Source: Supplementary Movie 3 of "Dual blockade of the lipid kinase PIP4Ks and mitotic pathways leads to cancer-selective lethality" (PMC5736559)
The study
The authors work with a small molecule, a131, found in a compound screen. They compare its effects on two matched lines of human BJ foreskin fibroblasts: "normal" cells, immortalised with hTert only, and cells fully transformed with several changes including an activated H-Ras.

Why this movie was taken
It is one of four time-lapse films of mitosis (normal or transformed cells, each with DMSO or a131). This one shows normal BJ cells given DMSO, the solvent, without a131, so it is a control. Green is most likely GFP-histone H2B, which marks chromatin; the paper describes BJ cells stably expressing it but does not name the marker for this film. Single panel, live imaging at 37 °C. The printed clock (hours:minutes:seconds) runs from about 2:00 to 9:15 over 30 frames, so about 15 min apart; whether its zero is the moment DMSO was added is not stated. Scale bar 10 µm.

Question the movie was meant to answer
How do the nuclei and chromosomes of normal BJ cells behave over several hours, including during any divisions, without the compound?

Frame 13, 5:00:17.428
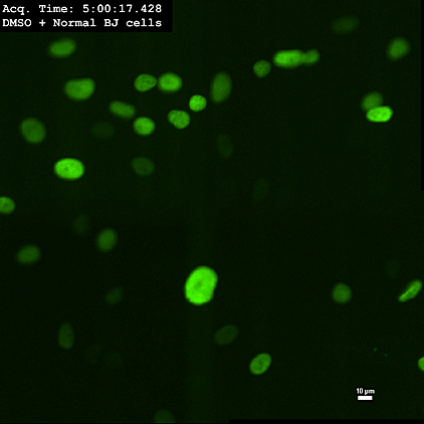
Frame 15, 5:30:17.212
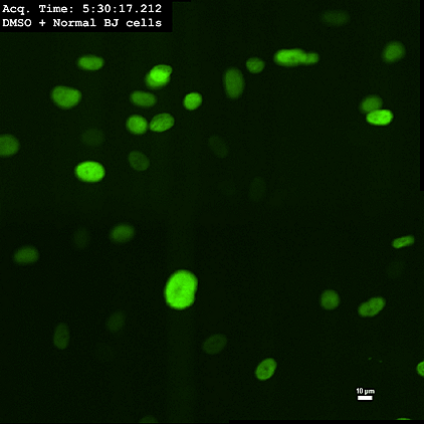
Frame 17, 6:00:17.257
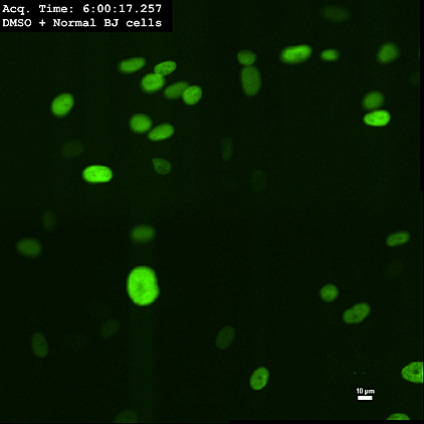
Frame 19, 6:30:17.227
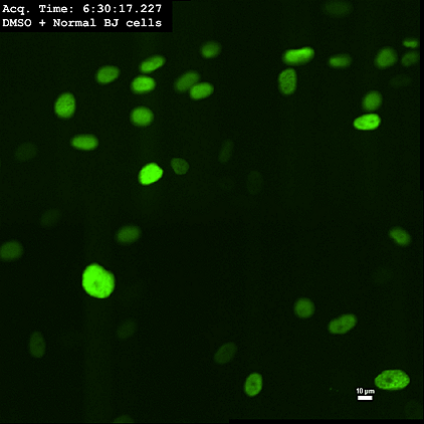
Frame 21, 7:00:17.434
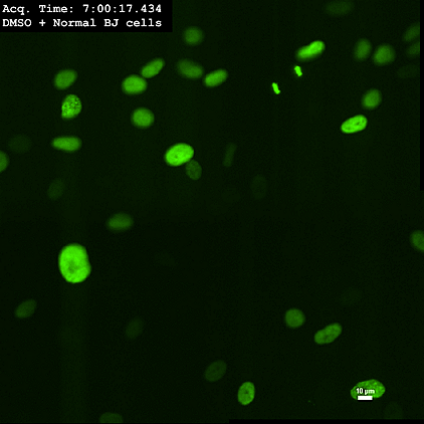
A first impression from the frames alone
Nuclei narrow along the direction of travel just before a sudden long jump. The notes treat each of these as a false mitosis that was squeezed or tilted. Side by side they share a sequence. The edge nucleus becomes a narrow streaked bar at 5:00, then moves about 20 µm by 5:15 and rounds up. The bright nucleus creeps for about 45 minutes while turning boxy (6:00-6:15), jumps about 35 µm by 6:30, looks short and angular, then relaxes and nearly stops. The daughter nucleus becomes a pinched bar at 8:45, then moves about 30 µm by 9:00 and widens. In each case the long axis lies roughly along the jump (distances estimated by eye). Known: fibroblasts can store tension in a stuck rear and release it, and actomyosin can squeeze and push the nucleus. Inference: flattening marks a loaded state, and the jump is its release, or the nucleus is being forced through a tight gap beside a neighbour. One narrow nucleus near the right edge (5:30-6:00) did not jump, so the link is not universal. Three cases are few.

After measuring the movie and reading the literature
Some nuclei thin briefly around fast moves
In this control film a few fibroblast nuclei become narrow just before or during a 20-35 µm move, but 31 of 35 long moves happen without strong narrowing, 14 of 18 strongly narrow nuclei do not then jump, and the second film of normal cells does not clearly repeat it.

The needed tests come first because most went against the claim. Across 38 tracks in this film, a nucleus's width did not predict its next step (rho -0.018, p 0.65), which is the first reader's own refuting result. Of 35 steps above 15 µm, 31 lacked strong narrowing, and 14 of 18 strongly narrow frames were not followed by one. Movie 4, normal cells with a131, shows no clear effect (0.994, p 0.60), although its coarser pixels weaken the test and the condition differs. The transformed-cell films could not be tested properly. Order within a jump, tension and 3D shape cannot be tested at 15 min with chromatin alone.

What is seen: the three shape changes are real. The edge nucleus at frame 13 is a bar of 0.68 its usual width and then travels 22 µm. The bright nucleus slows to 2-5 µm per frame, narrows modestly to 0.86, then travels 35 and 18 µm along its long axis. The daughter at frame 28 is 0.63 of its usual width and 1.21 of its length, then travels 31 µm. Integrated green barely changes, so these are whole interphase nuclei reshaped or turned. Only the bright nucleus fits 'stuck, then released': the daughter had already been moving 13 µm per frame, and the edge nucleus was cut by the border beforehand.

Long steps do carry a slight signature. Width is 0.945 of usual before the 35 steps, and 0.966 once the three nominated events are removed (p 0.008 by event, 0.036 by cell; 0.055 by cell if those cells are removed entirely). Width after the step is not significantly different from before. So slight narrowing accompanies long moves here and has not been shown to precede them. One further nucleus, track 32, narrows to 0.80 and then moves 24 µm along its axis with no detected neighbour near.

The simplest account, an inference, is that a migrating fibroblast's moving boundaries draw out its soft nucleus, with contact contributing in the daughter's case. That mechanism is described for fibroblasts (PMC8730821). Narrowing followed by a burst and rounding is established in pores (PMC6627020), and cyclic nuclear compression has been seen in planar migration (PMC10936625). What is left as new is a small, unreplicated width deficit in one film. The source paper uses these films only for mitosis. Selection of striking events, squeezing past unlabelled cells, rolling on edge and stored tension all remain possible.

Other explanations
1. Loaded state then release (stuck rear, stored tension), about 0.1. For: 1 of 3 nominated cells (track 13) nearly stops, narrows modestly, then jumps 35 µm. Against: track 6 was already moving 13 µm per frame; track 28 cannot be judged; width does not predict the next step (rho -0.018); before and after widths do not differ. Needs faster sampling and contractility inhibitors: cannot be run.
2. Squeezing beside a neighbour, about 0.15 as the main cause. For: track 6 in frame 28 abuts nucleus 44 (21.5 µm between centres), and in frames 15-17 lies beside nucleus 15. Against: tracks 28 and 32 have no detected nucleus within about 49 and 90 µm; 21 narrow frames have median nearest neighbour 22 µm against 28 µm for 644 others, with no significance test made. Unlabelled cells may exist.
3. Nucleus rolled on edge, about 0.1. For: track 28 narrows without lengthening, with integrated light conserved. Against: track 6 lengthened by 21%. No z data, so cannot be run.
4. Chance and selection of striking events from about 600 track steps, about 0.15. For: the scan was chosen by eye, several cut-offs were tried, removing the nominated events cuts the width deficit from 5.5% to 3.4%, and Movie 4 is negative. Against: the leave-out effect stays at p 0.008 by event and 0.036 by cell, and track 32 is an independent example.
5. Tracking swap, drift or false mitosis: rejected for the three nominated cases.

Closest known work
Nearest in phenomenon, PMC6627020 (opened): HT1080 cells in collagen or micropores; the nucleus deforms, then rounds with up to sixfold speed peaks, moving about half its diameter. Same: narrow nucleus, burst, rounding. Differs: 3D confinement and tumour cells; wide pores lack the effect.
Nearest in mechanism, PMC8730821 (opened): perspective on fibroblasts in which moving cell boundaries shape a compliant nucleus. Differs: does not test next-step jumps in the passages read.
PMC10936625 (opened): planar NIH 3T3 wound migration with cyclic nuclear compression and relaxation. Differs: passages read do not link narrowing to the next step.
PMC11338266 (opened): nuclei pulled, elongated and accelerated in 3D channels, consistent with elastic release. Differs: engineered confinement, cancer cells.
PMC6035388 (opened): nuclear deformation in fibroblasts linked to YAP1 transit, not to jumps.
Left as new: only a small, unreplicated width deficit around long steps in one film of BJ fibroblasts in ordinary culture.

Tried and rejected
- Width, aspect ratio and area against next and previous step, within-track permutation, Movies 3 and 4: all null except borderline aspect ratio against next step in Movie 3 (p 0.05).
- First solidity filter dropped the frame 28 bar; relaxed so the measure finds the visible cases.
- Track 6 swapped identity in frames 29-30 on merging with nucleus 15; its frame 29 position was set by eye from a check.
- Leave-out of nominated events and of whole nominated cells; cell-level p rises to 0.055 in the latter.
- Degrading Movie 3 to Movie 4 pixel size as a sensitivity control.
- Drift as cause of jumps rejected. All 35 long steps were displayed as pairs; some in dim or edge nuclei are less certain.
- Several cut-offs tried without correction, so p values are descriptive.
- Not run: significance test of neighbour distance.

